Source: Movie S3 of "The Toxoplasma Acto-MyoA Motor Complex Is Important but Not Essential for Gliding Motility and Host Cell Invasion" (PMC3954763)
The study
The authors use conditional gene knockouts in the parasite Toxoplasma gondii to ask what components of its actin-myosin motor (such as myosin A, MLC1, GAP45 and actin) do in gliding motility, exit from host cells and host cell invasion.

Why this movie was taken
It is a control recording for the analysis of host cell entry. The parasite is a tachyzoite of the RH Δhxgprt strain, which has the motor intact and serves as the control for the myosin A knockout. Parasites were released artificially from infected cells by scratching and passage through a needle, added to human foreskin fibroblasts (HFF), allowed to settle for about 20 min, and filmed live with a 40x objective at 37 °C and 5% CO2. The image is a single greyscale panel; no fluorescent marker is mentioned for it. One frame per second; the printed clock shows minutes:seconds, from 00:00 to 01:09. Scale bar 5 µm.

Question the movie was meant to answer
How does a control parasite behave at a host cell over this period, and what are the timing and character of any movement or change in shape?

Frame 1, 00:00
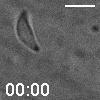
The system is one extracellular Toxoplasma tachyzoite and the fibroblast it must enter to replicate. From other work, its crescent shape is held by a subpellicular microtubule basket and the inner membrane complex beneath the plasma membrane. The apical end carries the conoid, and micronemes there secrete adhesins that grip the substrate. In the standard model, GAP45 and MLC1 anchor myosin A in the narrow space between plasma membrane and inner membrane complex, where it drives actin and linked adhesins rearward, pushing the parasite forward. During invasion, rhoptry neck proteins and AMA1 build a ring-shaped junction with the host membrane, through which the parasite passes into a forming vacuole. This control has the whole motor, so its timing sets the reference for the myosin A knockout.

At this moment the tachyzoite appears to be still outside: it is a full crescent about 7 µm long and 2–2.5 µm wide, with a refractile rim along most of its outline and no constriction that would mark a junction. Both ends taper, one capped by a dense spot, so I cannot yet say which is apical. The fibroblast is probably the flat, nearly contrastless sheet around it, with no edge visible. One frame cannot show whether the parasite is gliding.

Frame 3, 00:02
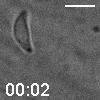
The tachyzoite is pivoting rather than gliding forward, as though its unspotted end were held while the rest of the body swings. Over two seconds the dense-spotted end sweeps about 1.3–1.4 µm sideways, toward the convex flank, turning the long axis by roughly 13°. The opposite tip barely moves, and a neighbouring particle does not share the sweep, so stage drift cannot explain it. The swing is slightly larger in the first second than in the second.

The anchored tip probably reflects local adhesion. In other work, most invading tachyzoites begin with such a pivoting "impulse" from rest, often followed by a short helical twist or part of a circle (PMC4316648), so the swing could be a preparatory movement, though it does not predict entry by itself. If myosin A is driving the turn, its force is going into reorientation rather than travel along the long axis, but a tethered parasite nudged by fluid could swing the same way. Polarity remains open: the held tip could be an apical end engaging the host or a posterior end still stuck while the apex searches.

Body length and outline are essentially unchanged and no constriction has appeared, so there is no sign of entry.

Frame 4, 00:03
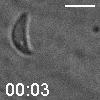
The tachyzoite stops pivoting and shifts as a whole, with the end that carried the dense spot leading. Both tips move about 0.5 µm along the long axis within this second while the neighbouring particle stays put, so the tip that had seemed held has slipped or let go. The sideways swing does not continue.

The body also looks more strongly curved: the concave flank, nearly straight before, now bows inward, and the leading tip hooks toward that side. Length is unchanged, so the parasite has either flexed or rolled about its long axis to show more of its crescent. The dense spot's blending into a dark tip fits a roll or tilt.

A short axial advance with bending or rolling is what myosin A-driven gliding could produce. As tachyzoites glide apical end first, the leading end is tentatively apical, but one step could still be passive. No constriction is visible, so there is no sign of entry.

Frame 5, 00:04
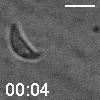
The tachyzoite is now travelling along a curved path that resembles the start of circular gliding. In one second its leading tip advances about 1.5 µm in the direction it was hooking, and the long axis turns roughly 35° toward the concave flank, opposite to the first swing. The rear moves farther, nearly 3 µm, onto ground the convex flank had occupied, so it skids outward as well as following. The neighbouring particle stays still.

This strengthens the case for active, myosin A-driven motion and for the leading end being apical: the advance is larger and follows the body's own curve, which passive drift would not readily produce. The turn runs counterclockwise as displayed, like circular gliding in other work at about 1–3 µm/s. The larger rear displacement suggests that adhesion is stronger toward the front, probably through newly secreted adhesins.

Length is nearly unchanged and there is no constriction, so the parasite is moving but shows no sign of entry.

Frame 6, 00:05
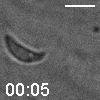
The tachyzoite keeps turning counterclockwise, but this second looks more like a pivot near its front than travel around a circle. The leading tip advances just under 1 µm, while the rear sweeps about 2 µm sideways toward the convex flank. The axis turns another 20–25°, somewhat less than in the previous second, and the neighbouring particle stays still.

In simple circular gliding the rear would follow the front's track, so this skid weakens my earlier reading of circular gliding, though the continued turn in one direction still favours active motion over random drift. Probably, adhesins near the apical end hold the substrate while myosin A pulls locally against them, and the poorly attached rear is levered around. A passive swing about a front tether remains possible, but the tip's own advance argues against a fixed anchor.

The front still hooks toward the concave flank. The pale internal granule keeps roughly its distance from the leading tip, so the body turns largely as a unit. No constriction is visible, so there is no sign of entry.

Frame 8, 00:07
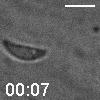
The tachyzoite is losing speed and has almost stopped advancing. It still turns counterclockwise, but only about 12° over two seconds, more in the first than the second, compared with 20–25° in the single second before. The leading tip shifts about 0.5 µm, mostly sideways, while the rear swings about 1 µm, so the body gains almost no ground along its axis.

Its outline changes as the turn fades: the concave flank straightens, and the leading tip loses its hook and looks blunter. Length stays near 7 µm, so the parasite is either relaxing its bend or rolling about its long axis to hide its curve. A roll could also explain the small shift of the pale granule within the outline. In other work, such rolling accompanies helical gliding, but this could equally be a pause.

Probably, myosin A is now producing little net traction, or adhesion near the front is resisting it. The blunt tip might reflect contact with the host, but without a constriction it is no evidence of entry.

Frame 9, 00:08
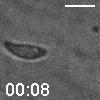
The tachyzoite now seems to be rolling about its long axis, with almost no forward travel. The formerly concave flank, straight a second ago, now bulges outward along most of its length, so the crescent looks more like a spindle. The pale granule shifts about 0.3–0.4 µm, partly toward that flank, while the leading tip barely moves. Simple relaxation of a bend would not readily produce a bulge, so this favours the roll I raised earlier, although a change in tilt remains possible.

The counterclockwise turn has nearly ended: the axis rotates only a few degrees and the rear tip moves about 0.4 µm. In other work, tachyzoites gliding helically roll as they advance, probably because the motor pulls along a path that spirals around the body. Here the roll comes without clear advance, so it may be a change between types of movement, or a passive settling.

A shallow dip on one flank near the rear probably reflects curvature seen at a new angle. It is not a ring-like constriction at the leading end, so entry is still not evident.

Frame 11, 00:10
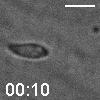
The tachyzoite continues to roll about its long axis, and probably tilts, while its front nearly holds its place. The flank that was once concave now bulges more strongly toward the front, while the opposite, convex flank flattens. The pale granule also blurs and spreads, as it would if it turned out of focus.

The leading tip creeps only about 0.3 µm over the two seconds, while the rear tip comes in by about 0.7 µm, roughly 0.3 µm/s, and the axis turns only a few degrees. The body's visible length therefore falls by about 0.3 µm, to near 7 µm. The microtubule-supported pellicle makes true shortening less likely than one end lifting or dipping. Local motor traction could twist the body around a held front, but a loosely attached parasite settling passively could look similar.

The blunter front and narrower rear weaken my tentative polarity, because tachyzoites usually taper more at the apical end. The bluntness might only reflect tilt. No ring-like constriction is visible, so there is still no evidence of entry.

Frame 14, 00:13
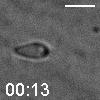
The tachyzoite is probably tilting out of the plane of the substrate around its front, without gliding. Its leading tip moves only about 0.2 µm in three seconds, while the rear tip draws in about 1.2 µm, unevenly from second to second but at much the same average pace as before, 0.3–0.4 µm/s. Its visible length falls from about 7 to just over 6 µm, so the body would lie roughly 30–35° out of plane if its true length is still just over 7 µm. Width barely changes, which fits tilt, although real contraction would widen it only slightly.

The front becomes a thick, dense cap, and the pale granule sharpens again beside it, supporting a change in depth along the body. Adhesins probably hold the front while motor force or fluid lifts the rear. Alternatively, the rear is attached and the front lifts, as in the upright stance tachyzoites take before twirling in other work (PMC3906025). A third possibility is that the front is already pushing steeply down into the host, hidden beneath the cap; the steady approach of the rear to a fixed point would fit that too.

Polarity is unresolved and the front shows no ring-like constriction, so the shortening alone is not evidence of entry.

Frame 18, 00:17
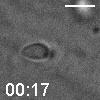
The tachyzoite is probably entering the host cell, front end first. A small dense lobe emerges ahead of the dark cap, faint at first around 00:15–00:16 and distinct by 00:17, when it projects about 1 µm beyond a narrow waist. The waist stays where the front was held, while the rear tip advances about 1.5 µm at a fairly steady 0.3–0.4 µm/s, so the body seems to be feeding forward through a fixed point. The neighbouring particle barely moves.

That fits a host-anchored moving junction: in the standard model, AMA1 and rhoptry neck proteins form the ring and myosin A pulls the parasite through it. It also supports the leading end being apical, despite its earlier bluntness. Conoid extrusion alone would be too small, but a tilted tip coming into focus could still mimic the lobe.

The rear approaches at the same pace as during the earlier foreshortening, with no break when the lobe appears. The two may therefore be one movement: the tip may have begun to penetrate steeply downward, hidden under the dense cap, several seconds before it came into view. The visible lobe dates the latest likely start of entry, not necessarily the first contact.

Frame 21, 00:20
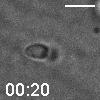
The tachyzoite is probably continuing to invade, passing more of its body through a stationary constriction. The rear tip advances about 0.6 µm in three seconds, while the dense front of the outer body holds its place and the far edge of the lobe moves forward by about the same amount. The rear-to-lobe length therefore stays near 5.5 µm: what the outer part loses, falling from about 4.5 to 3.9 µm, the lobe gains. This transfer weakens the idea that the lobe was only a tilted tip coming into focus.

The lobe also widens to about 2 µm and softens, and a pale band now separates it from the outer body. The band probably marks the junction region, while lower contrast would fit an apex surrounded by host cytoplasm, though defocus could contribute.

Rear advance slows from about 0.35 µm in the first second to roughly 0.15 µm/s. Myosin A is probably still pulling, but against resistance at the junction or from host cortical actin.

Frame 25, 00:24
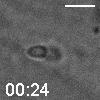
The tachyzoite is still entering, but slowly: the portion that appears to be inside the host grows from about 1.6 to 2.4 µm, while the outer part shrinks from about 3.9 to 3.3 µm. The boundary between them stays within about 0.2 µm of its place, as expected of a junction anchored in the host cell. The rear advances only about 0.4 µm in four seconds, a fairly steady 0.1 µm/s, so myosin A is probably pulling against continued resistance.

The front moves slightly farther than the rear, about 0.6 µm, with its largest step in the last second. Total visible length thus rises a little, perhaps because the tilted body is flattening or a compressed part is extending beyond the junction.

The inner portion is now a broad, rounded front, about as wide as the outer part. It lacks the strong dark outline and bright rim of the outer body, which fits host cytoplasm around a forming vacuole. The outer part also narrows, probably because the thicker mid-body is now feeding into the constriction.

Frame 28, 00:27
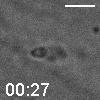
The tachyzoite is still entering the host and speeds up a little: more than half of its visible length now appears to be inside. The rear advances about 0.6 µm in three seconds, roughly twice its recent pace, and the last second brings the largest step. The boundary between outer and inner parts hardly moves as the outer part shortens from about 3.3 to 2.7 µm and the inner part grows from about 2.4 to 3.3 µm, so the case for a host-anchored junction strengthens.

Resistance has probably eased, or myosin A is pulling more effectively, but the movie cannot separate the two. The front again outruns the rear, moving nearly 1 µm, and total length recovers to about 6.1 µm. This fits a body flattening or extending beyond the junction.

The inner part separates into a dense front and a dark patch on one flank near the boundary. These could be parasite contents or a deformed vacuole edge. The outer part narrows to a pointed rear, as expected once the mid-body has passed through.

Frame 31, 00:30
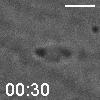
The tachyzoite keeps entering and gathers pace: roughly 70% of its visible length now appears to be inside the host. The rear advances about 0.7 µm in three seconds, with steps growing from about 0.1 to 0.4 µm. The boundary moves no more than about 0.2 µm, as the outer part shrinks from about 2.7 to 1.8 µm and the inner part grows to about 4.2 µm. Its small shifts have all been rearward, however, adding up to about 0.3–0.5 µm since 00:17, so the presumed junction is firmly held but may be slipping slowly along the body. The neighbouring particle drifts the same way by a smaller amount, and the tapering body could shift the apparent edge.

The front advances 0.9–1.0 µm, slightly farther than the rear, so most of this movement is transfer through the junction, with some continued flattening. A faint host structure ahead of the front, steady until about 00:24, has begun to shift forward, about 0.2 µm in these three seconds. The advancing parasite and its forming vacuole are probably pushing host contents aside, though the pale halo ahead of the front may exaggerate this.

The speed-up probably means that resistance falls as the tapering rear follows the thick mid-body, with myosin A still pulling. The outer part becomes a compact dense knob and the bright rim weakens, consistent with the body sinking into host cytoplasm. The rear remains outside, so entry is incomplete.

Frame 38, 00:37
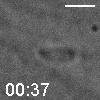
The tachyzoite has probably finished, or nearly finished, entering the host cell. Its rear advances only about 0.4–0.5 µm more and its front about 0.6 µm, both mostly by 00:34, and then both ends nearly stop, with length still near 6 µm. Meanwhile the dense rear knob shrinks, fades and merges with the body. By 00:34–00:35 the flank notch and constriction are gone, leaving a smooth, low-contrast oval with a faint pale rim around its rear, as expected of a parasite surrounded by host cytoplasm in a new vacuole. The faint host structure ahead has moved about another 0.3 µm forward and then settles too, which fits the advance ending.

The earlier speed-up did not continue, and the rear moved less than the 1.8 µm I had assigned to the outer part. I may have overestimated that part. Alternatively, host membrane drew back over the rear: in other work the junction slides to the rear when a tachyzoite stops early, more often in fibroblasts than in epithelial cells (PMC4316648). A small external stub could also be hidden by low contrast.

From the first distinct lobe, entry took about 17–18 s, and up to about 25 s if the foreshortening from about 00:09 was already penetration; other work reports 24 ± 8 s (PMC4316648). The halt suggests myosin A no longer has a junction to pull against. Vacuole sealing, and the final rotation described in that work, are not resolved here.

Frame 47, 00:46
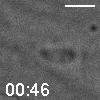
The tachyzoite now rests where its entry ended, probably enclosed in a new vacuole inside the fibroblast. Over nine seconds both ends stay within about 0.2 µm of their positions, no more than the neighbouring particle shifts, and length holds near 6 µm. This sustained halt supports completed entry rather than another pause at the junction, although a stalled parasite with a hidden stub is not excluded.

The dense patch at the rear pales slightly, mostly by about 00:41, but does not shrink, and the pale rim around it becomes too faint to follow from second to second. No constriction or external knob reappears. A body settling evenly into host cytoplasm would fit this, as would a slight change of focus, so the fading does not show that host membrane is closing over the rear.

In other work, myosin A-driven locomotion normally stops once the parasite is inside its vacuole. Here the stillness matches that, without showing whether the motor is switched off or simply lacks traction.

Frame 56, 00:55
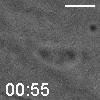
The tachyzoite stays at rest, probably in its new vacuole. Over these nine seconds neither end moves more than roughly 0.2 µm, and length stays near 6 µm. The halt has now lasted about 20 s, about as long as entry itself and far longer than any slow spell during it, so completed entry is more likely than a stall at the junction. No waist or external knob returns, and the parasite does not back out.

The long axis turns very slowly, by about 2–3°, as the front drifts slightly sideways. That is close to the limit of what the blurred ends can show. It is far too slow to resemble the earlier turning, so it is probably passive movement with the surrounding host cytoplasm.

The two dense ends and paler middle persist, suggesting the body broadly keeps its orientation. In other work, the vacuole is pinched off from the host surface after entry, but that cannot be resolved here.

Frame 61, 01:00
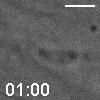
The tachyzoite remains at rest, probably enclosed in its vacuole, and the host cell shows no visible reaction around it. The outer limits of its two dense ends stay within about 0.2 µm of their places, and its long axis keeps nearly the same direction. No waist or external knob returns, so about 25 s without travel adds modestly to the case for completed entry.

The darkest parts of the two ends do move slowly apart, by about 0.3 µm over the five seconds, though the outer edges barely follow. The body may be levelling out in its vacuole, so that more of its length lies in the plane of view, or its contents may be shifting slightly; a small change in focus could look similar. It is not evidence that the motor has restarted, because the parasite as a whole goes nowhere.

In other work, replication takes hours, so no division would be expected on this timescale.

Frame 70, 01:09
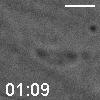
The tachyzoite stays essentially at rest, probably in its vacuole, with at most a very slow shift. Its rear dense end creeps about 0.3 µm backward along the long axis in nine seconds and its front by perhaps 0.1–0.2 µm the same way, while the neighbouring particle hardly moves. The two ends therefore lie slightly farther apart, as if the body were still levelling out. At about 0.04 µm/s or less this is much slower than entry and in the opposite direction, so it is not renewed penetration. It probably reflects passive settling with the host cytoplasm, although the blurred ends make even the shift uncertain. The body does not turn noticeably, and no waist or external knob returns, so after about 35 s of halt completed entry remains the best reading.

The whole sequence is thus a brief turning movement, several seconds of rolling and tilting around a held front, and passage through a nearly fixed constriction, then rest. Visible passage took 17–19 s, or up to about 25 s if penetration began during the tilting. The uneven entry speed shows that a parasite with its motor intact need not invade smoothly. This single recording cannot assign that to myosin A or prove vacuole sealing.

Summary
A Toxoplasma tachyzoite probably enters a fibroblast here. In the standard model, adhesins grip the surface and a junction, while myosin A, held by GAP45 and MLC1 beneath the plasma membrane, pulls on actin to drive the parasite forward. None of these molecules is visible here. The extracellular crescent pivots, then moves and turns counterclockwise, fastest at 00:03–00:05, and slows by 00:07. From about 00:08 to 00:14 it appears to roll and tilt around a held front, and its visible length falls from about 7.2 to below 6 µm. A lobe emerges beyond a waist at 00:15–00:17, and body material passes through this nearly fixed constriction, which slips rearward by only about 0.3–0.5 µm. The rear advances at about 0.3 µm/s from 00:08 to 00:18, slows to 0.1 µm/s or less around 00:20–00:24, then speeds up to 00:30. A faint host structure ahead is displaced forward by about 0.7 µm between 00:24 and 00:36. By 00:34–00:35 the constriction has gone, and the low-contrast parasite then largely rests until 01:09, probably in a vacuole, with its two ends drifting slightly apart.

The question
The movie answers this partly. It shows timing and character well: a brief turning movement (00:00–00:07), rolling and tilting without clear advance of the front (about 00:08–00:14), and a constriction moving along the body in one uninterrupted but uneven passage of about 17–19 s (clearest at 00:17, 00:20, 00:24, 00:27 and 00:30). The true duration may be nearer 25 s, because the rear was already approaching the held front at the same speed before the lobe appeared; other work reports 24 ± 8 s (PMC4316648). About 35 s of near-rest follow (00:35–01:09). The transfer of length past a nearly fixed waist, the loss of the refractile rim and the displaced host structure support host entry. Without membrane or junction markers, the movie cannot prove complete enclosure or vacuole sealing. One parasite cannot establish typical control timing, and no knockout is shown here to assign the force to myosin A.

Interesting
1. The rear stops roughly 1 µm short of the constriction's last visible position and 1.5–1.8 µm short of its first, although no waist remains. The junction and host membrane may slide over the rear, as reported in fibroblasts when forward motion is interrupted (PMC4316648); a hidden stub or misjudged boundary is possible. Confidence is low to moderate. Live RON-labelled junctions with a host membrane marker, plus antibody accessibility of the rear, would test this.

2. Entry slows about threefold, then speeds up as the mid-body passes. Resistance to the widest part could explain it, from host cortical actin or from the parasite's nucleus, which is squeezed at the junction in other work (PMC6893294). The speed change is fairly certain, its cause uncertain. Tracking many entries against body width, with nucleus and host actin imaged, would help.

3. The parasite pivots and turns briefly, then enters where its front stopped. In other work most invasions follow such an impulse, proposed to position the apex (PMC4316648). Whether the later tilt was passive settling, apical alignment or already hidden penetration is unclear; confidence is low. Three-dimensional imaging with apical and junction markers, compared with parasites that fail to enter, would distinguish these.

